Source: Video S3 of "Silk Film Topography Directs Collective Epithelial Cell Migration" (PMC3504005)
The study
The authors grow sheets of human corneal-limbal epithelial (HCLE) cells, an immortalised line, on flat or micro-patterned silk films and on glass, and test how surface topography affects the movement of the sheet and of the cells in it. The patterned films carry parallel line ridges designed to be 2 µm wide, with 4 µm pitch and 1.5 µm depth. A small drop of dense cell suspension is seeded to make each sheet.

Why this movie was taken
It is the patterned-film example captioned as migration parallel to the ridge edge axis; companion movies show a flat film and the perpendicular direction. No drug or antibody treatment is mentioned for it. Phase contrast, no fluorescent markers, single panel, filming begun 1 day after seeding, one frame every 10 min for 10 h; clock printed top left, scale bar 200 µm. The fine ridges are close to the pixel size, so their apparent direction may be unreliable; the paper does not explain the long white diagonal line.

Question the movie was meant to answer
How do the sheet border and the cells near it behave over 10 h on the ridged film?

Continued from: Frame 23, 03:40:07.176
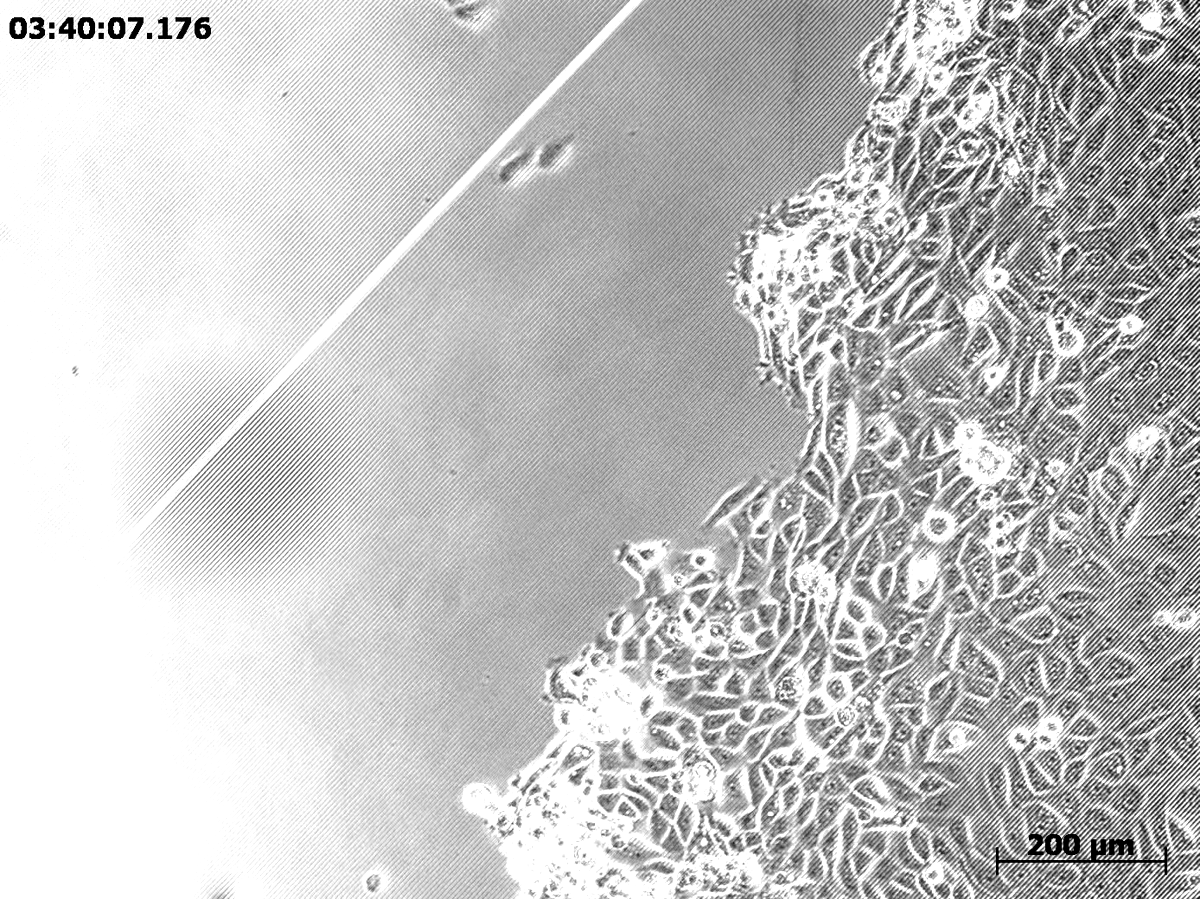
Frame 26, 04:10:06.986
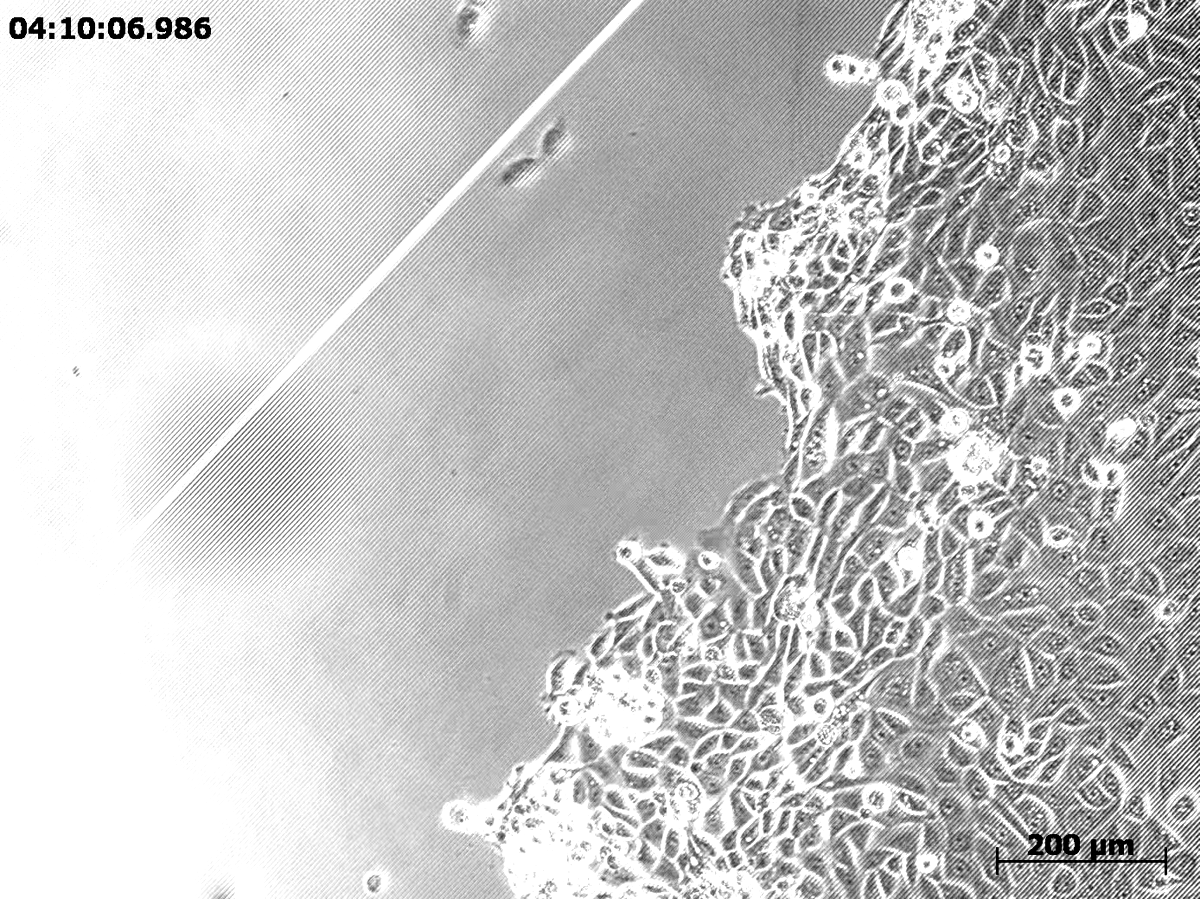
The sheet is now filling its notch. The deepest part of that edge gains roughly 15–20 µm, and the lone spindles on its lower side give way to a broad, rounded front, suggesting that single-cell pulling is being absorbed into collective advance. Cells behind this front lengthen near the apparent ridge axis, but the local margin runs similarly, so ridge guidance and tension remain tangled.

Elsewhere the margin loses ground. At the uppermost border, rounded cells bulge out within 10 minutes and sit beyond the edge as a small cluster by 20, while the edge behind them retreats about 20 µm; they have probably lost adhesion, though division could contribute. The lowest lobe's bright mass is pushed about 30 µm outward on a narrow neck, more like extrusion than traction.

Behind the notch, one round cell becomes a doublet within 20 minutes and then starts flattening, while at least two others newly round up. On open film, the pair swings back toward the ridge axis, so its orientation keeps fluctuating.

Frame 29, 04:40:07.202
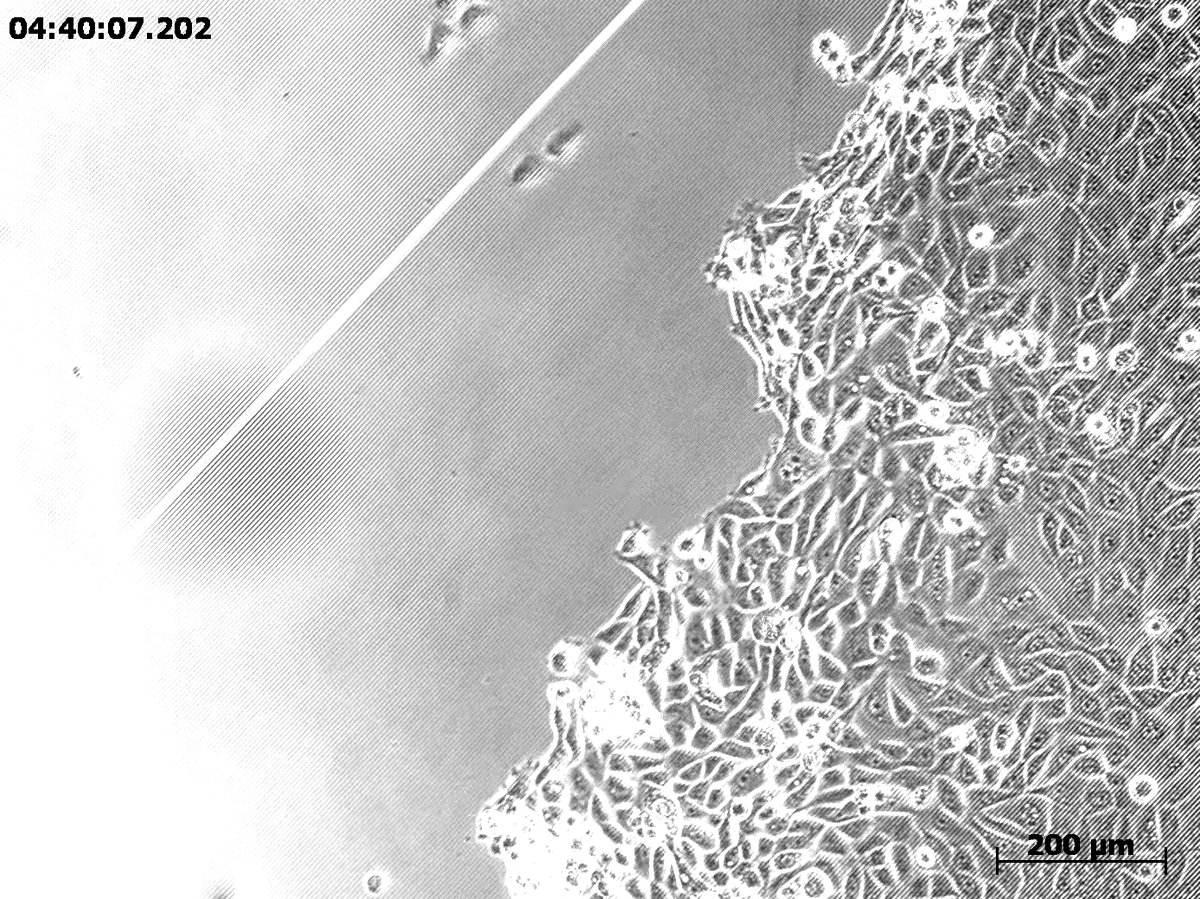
The sheet's margin is holding together as it moves, keeping hold of cells that looked likely to leave. The lowest lobe's bright mass is drawn back about 30 µm, mostly in 20 minutes, which corrects my extrusion reading: it was still attached, probably through junctions or contractile tails. The cluster at the uppermost border also stays tethered, by slender cells.

The upper bulge gains about 20 µm. At the notch, a broad, flat cell spreads across the deepest edge within 20 minutes and the margin smooths there, so filling now includes real spreading. Interior movement still fans out, with a clump behind the lower notch shifting about 35 µm. Farther back, many cells lengthen toward the border across the ridges, so stretch by the moving layer probably outweighs guidance there.

At least three round cells behind the bulge and notch become doublets, one flattening within 30 minutes. On open film, the pair stays near the ridge axis this time.

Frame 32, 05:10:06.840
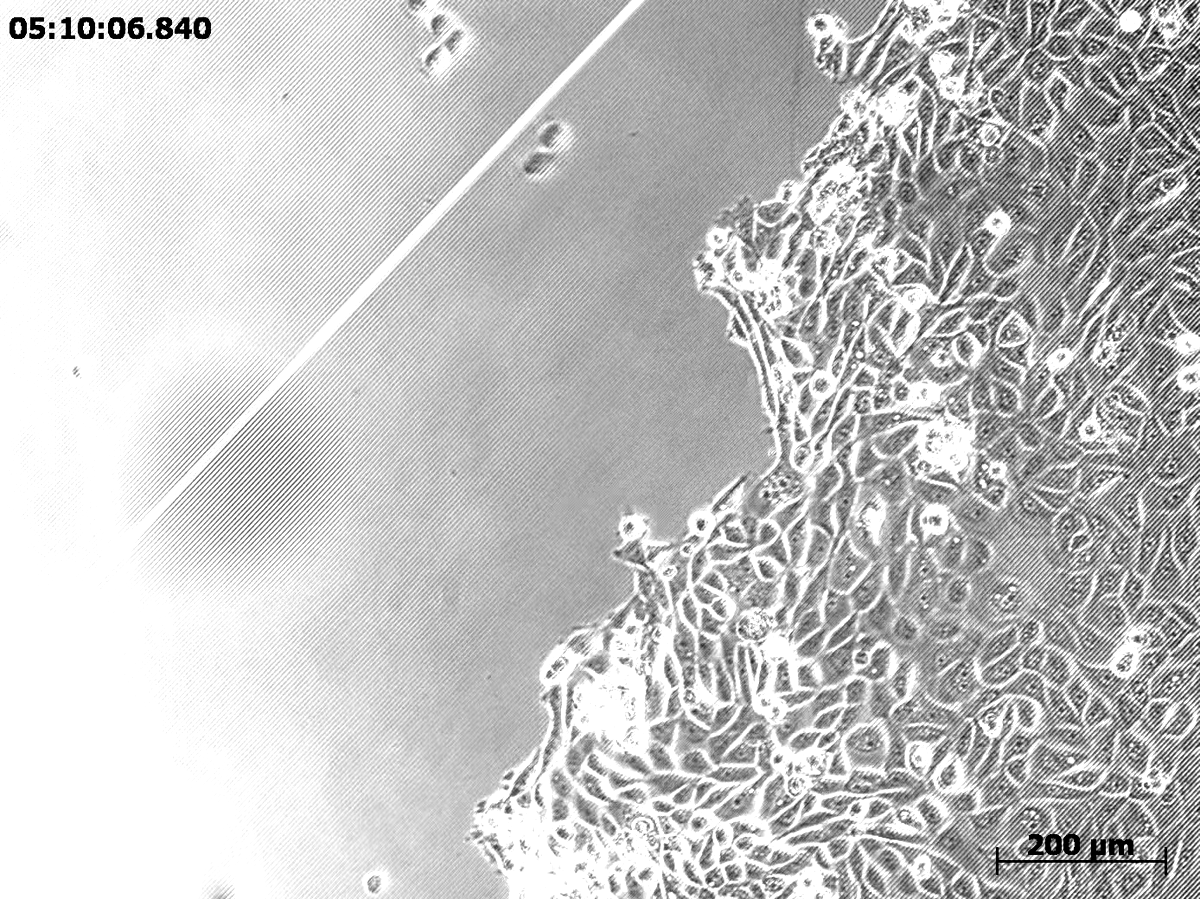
The sheet keeps advancing by stretching as well as crowding. The border just above the upper bulge gains about 20–30 µm and smooths out, the bulge gains roughly 15 µm, and the deepest notch about 10 µm. Between bulge and notch, edge cells become long, parallel spindles lying along the margin and across the apparent ridges. Tension between a faster lobe and a slower notch probably drew them out, overriding ridge guidance there. On the notch's lower side, one spindle instead projects along the ridges within 20 minutes.

Interior clumps still move about 25–30 µm outward, but one bright cell behind the bulge travels steadily about 25 µm along the apparent ridges toward the upper border instead, so such cells do not always report the layer's outward motion.

Division and respreading continue: a round cell behind the notch flattens within 20 minutes, and another deeper in the sheet appears as a touching pair. At the lower shoulder, a rounded edge cell spreads into the margin. On open film, the isolated pair contracts together again, showing unstable protrusion without neighbours.

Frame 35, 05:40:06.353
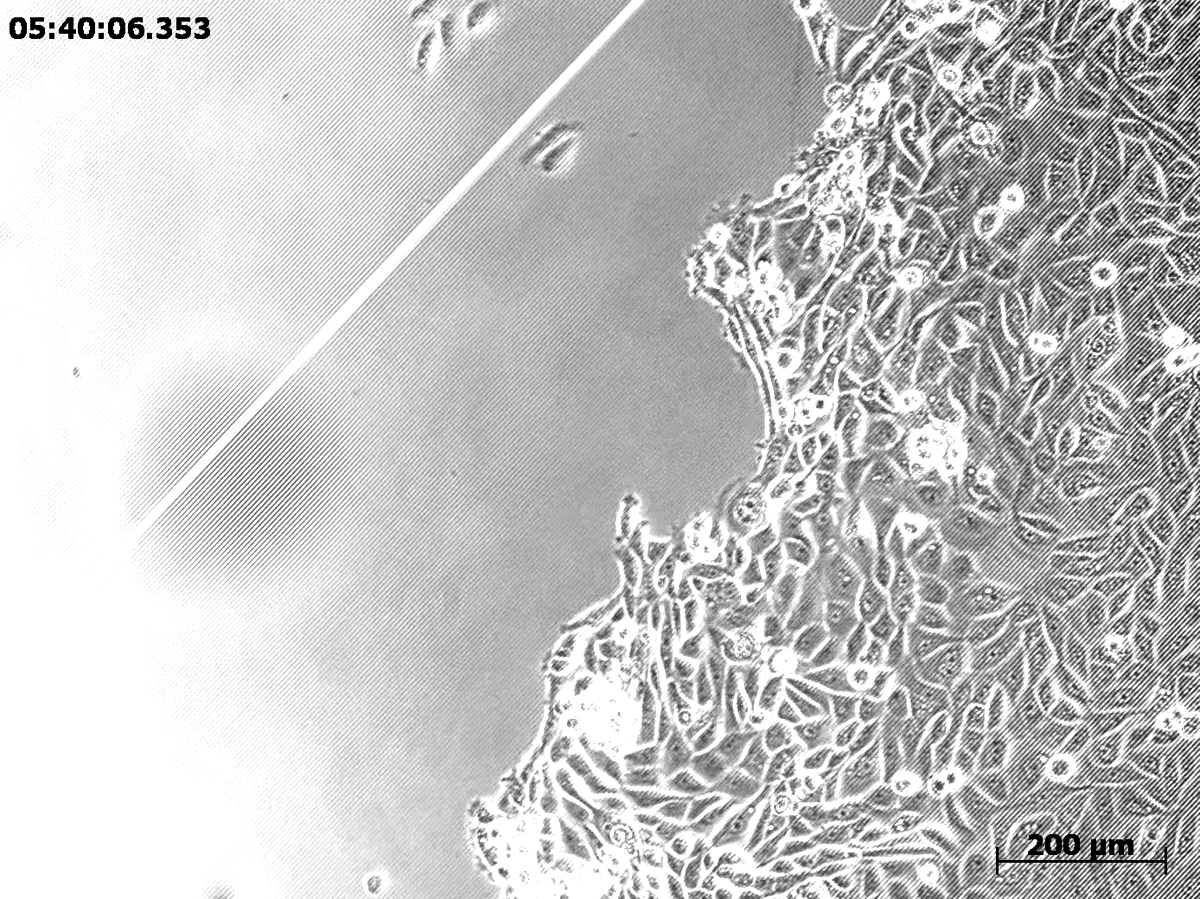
The sheet is relaxing its heaped margin into flatter, separate cells while the border gains only about 5–15 µm. The bright pile on the upper bulge shrinks to individual rounded cells beside newly visible broad, flat ones. At the notch, a granular cell travels about 40–45 µm roughly along the apparent ridges to the lower-side margin, where a broad, rounded front replaces the projecting spindle noted earlier. Guidance may help, but open space lies the same way. At the lower corner, a rounded edge cell stretches into a projection within 20 minutes, pointing about 35–40° off the ridge axis.

Behind the bulge, the layer begins to slide along the ridges toward the upper border, about 20 µm in 30 minutes, while the layer behind the shoulder slides the opposite way, so cells are spreading apart behind the notch. Deeper in, a spindle lying along the ridges rounds up within 10 minutes, showing that alignment does not prevent mitotic rounding. Behind the notch spindles, one round cell becomes a touching pair while a neighbour rounds up, so division continues within this stretched margin.

On open film, the contracted pair respreads into spindles along the ridges within 20 minutes, making guidance there intermittent rather than absent.

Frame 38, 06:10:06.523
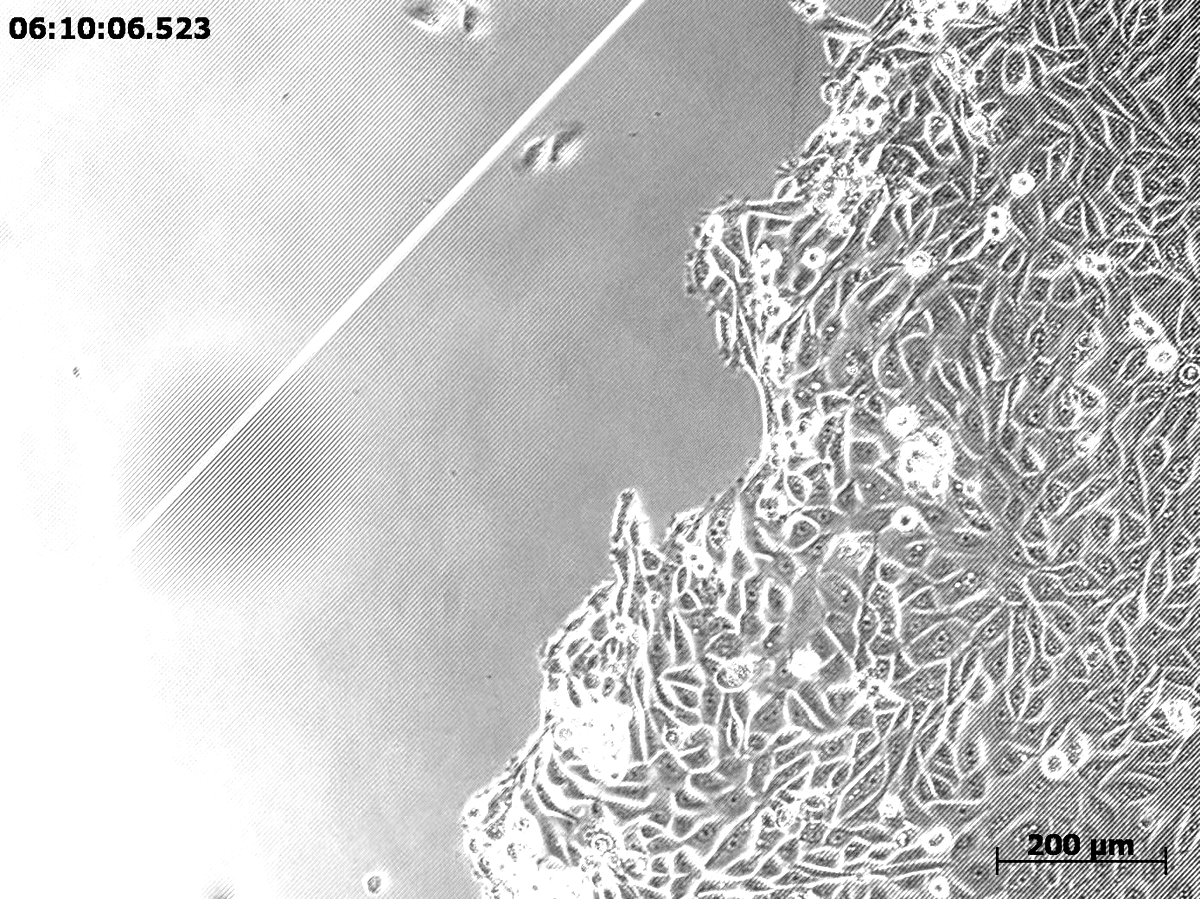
The sheet's margin is mostly holding position, gaining at most about 10–15 µm at the lowest lobe, while the layer behind it parts sideways. Behind the bulge, cells stream about 25 µm along the apparent ridges toward the upper border; behind the shoulder they stream about as far the opposite way, toward the lowest lobe, with little movement outward. Cells arriving behind the nearly fixed notch are probably diverted to either side, along a path the ridges may ease. Along the notch, the bundle of parallel spindles gives way to small, irregular cells above and a thin, smooth arc below. That is probably a margin under tension, though the arc has formed and broken before. The granular cell on the notch's lower side flattens into the edge, while the neighbouring projection persists without advancing much.

Well behind the notch, elongated cells converge on a common point from several directions, many off the ridge axis. Local pulling between neighbours probably orients them more strongly than the topography.

Behind the bulge, an oval cell rounds within 10 minutes and is a doublet by 30. One nearby round cell divides within 20 minutes and starts flattening, while an earlier doublet respreads.

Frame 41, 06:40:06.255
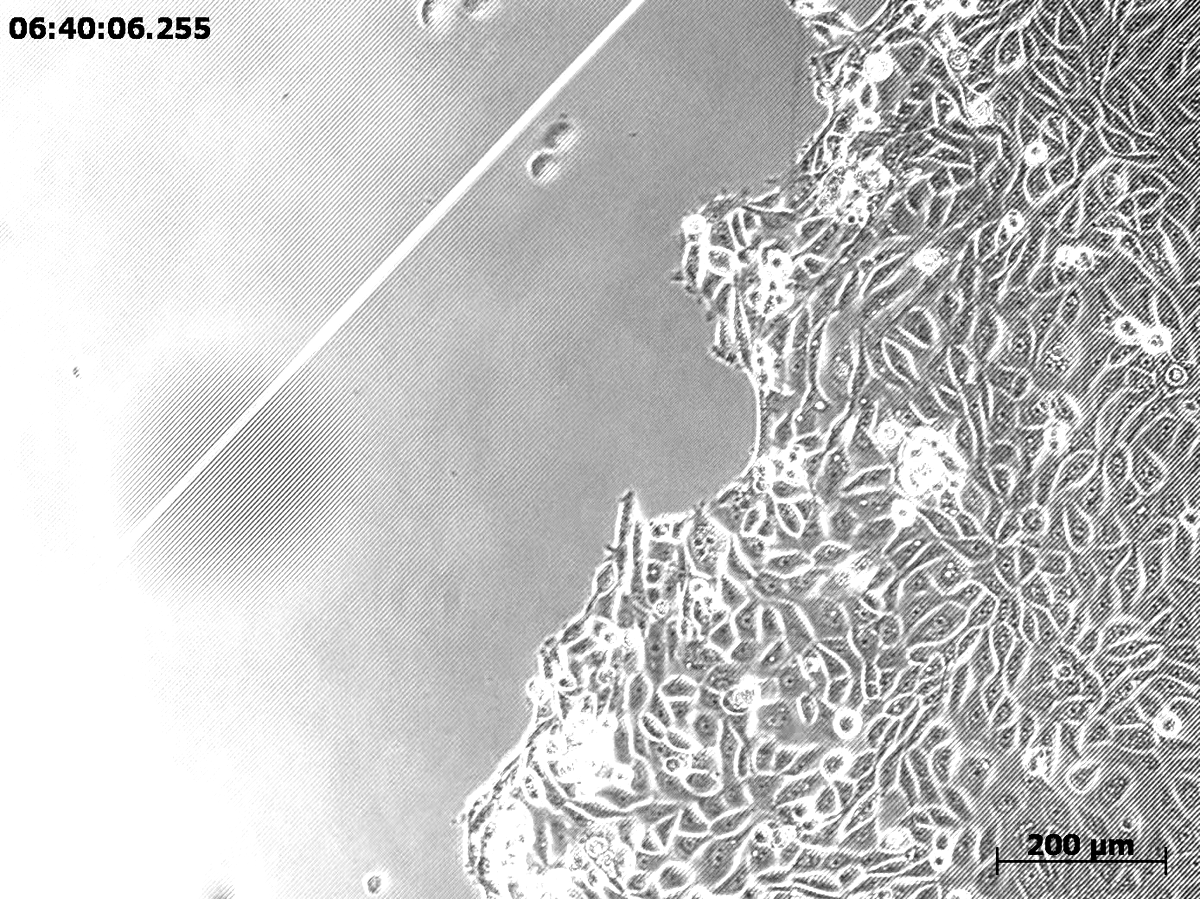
The sheet keeps delivering cells from behind faster than its notch can move. Deep interior cells travel about 25–35 µm outward, yet the large bright clump behind the notch barely shifts and the margin there gains only a few micrometres. Cells between them lengthen along the margin, across the ridges, probably squeezed from behind or stretched by the bulge, which advances about 15 µm. The notch's smooth arc persists throughout, so it is steadier than its earlier breaks implied. On its lower side, cells fill the recess beside the spindle, which thins without advancing and so hardly leads.

The layer goes on parting around the notch: behind the bulge it slides about 20 µm along the ridges toward the upper border, and behind the shoulder about as far toward the lowest lobe. One bright round cell behind the bulge travels about 40 µm in the bulge layer's direction, fastest in the first 10 minutes, so it runs alongside the border rather than toward it. A round cell nearby respreads, while another behind the lower shoulder rounds up within 20 minutes and remains round.

On open film, the aligned pair keeps its spindle shape briefly, then contracts into two rounded lobes, so its alignment is again temporary.

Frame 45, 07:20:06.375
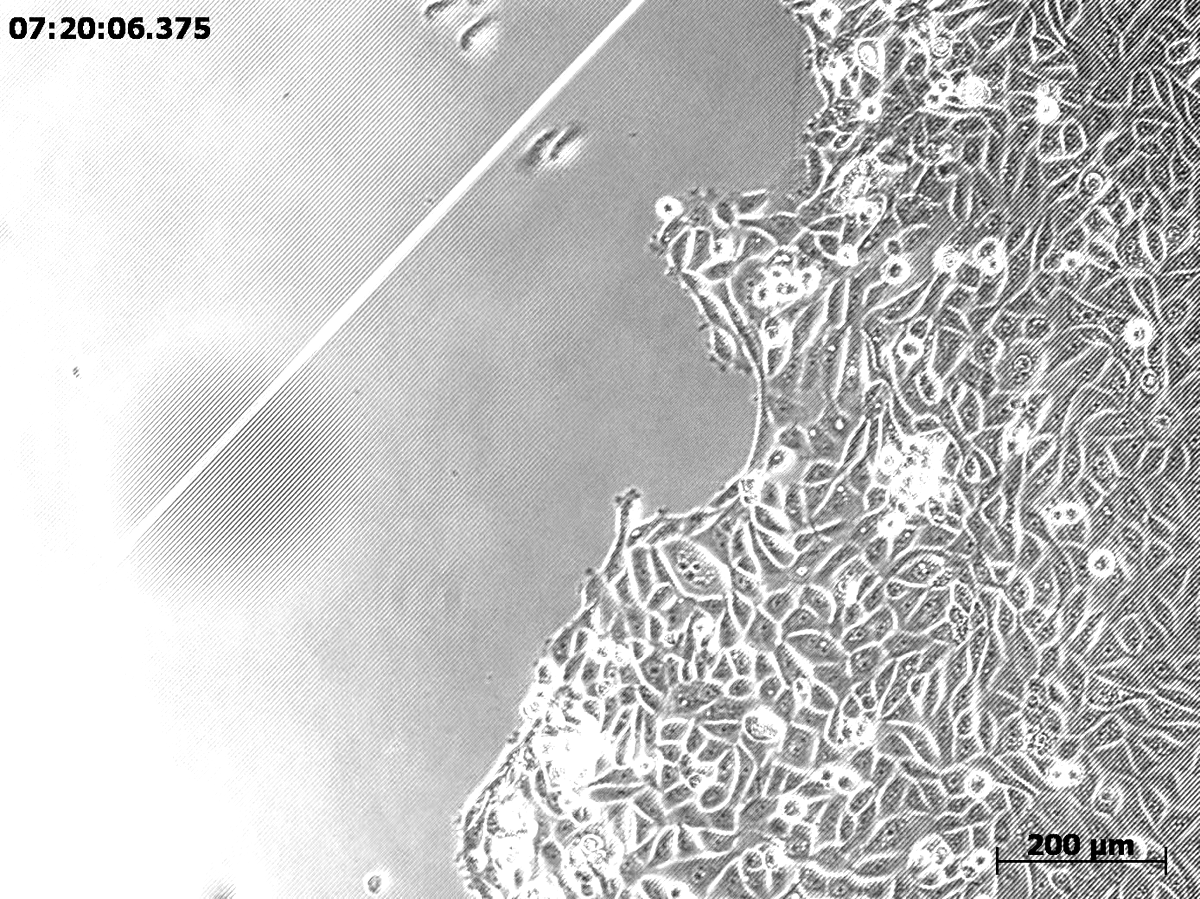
The sheet is advancing through its upper bulge, while the notch stays nearly fixed and its rim is pulled smooth. The bulge gains about 25 µm over 40 minutes and the deepest notch hardly at all. Most of the bright pile at the notch's lower corner flattens into elongated cells, probably as they gain adhesions, and the smooth rim now extends toward the projecting spindle, which still does not lead. This fits tension shared along the margin, though a contractile cable cannot be seen.

Behind the bulge, one bright cell moves about 45 µm toward the notch, close to the ridge axis, while another moves about 50 µm the other way, roughly parallel to the border and within about 30° of the ridges. Ridges offer an axis but not a sense of travel, so opposite movements do not argue against guidance; crowding or local pulling may choose the sense. The earlier convergence of elongated cells is no longer distinct, suggesting that such pulling is temporary.

Deeper in, a cell that rounded up early becomes a doublet after about 30 minutes; nearer the notch, a spread oval cell rounds up within 20 minutes and stays round. On open film, the contracted pair respreads into side-by-side spindles along the ridges, so that alignment recurs without neighbours.

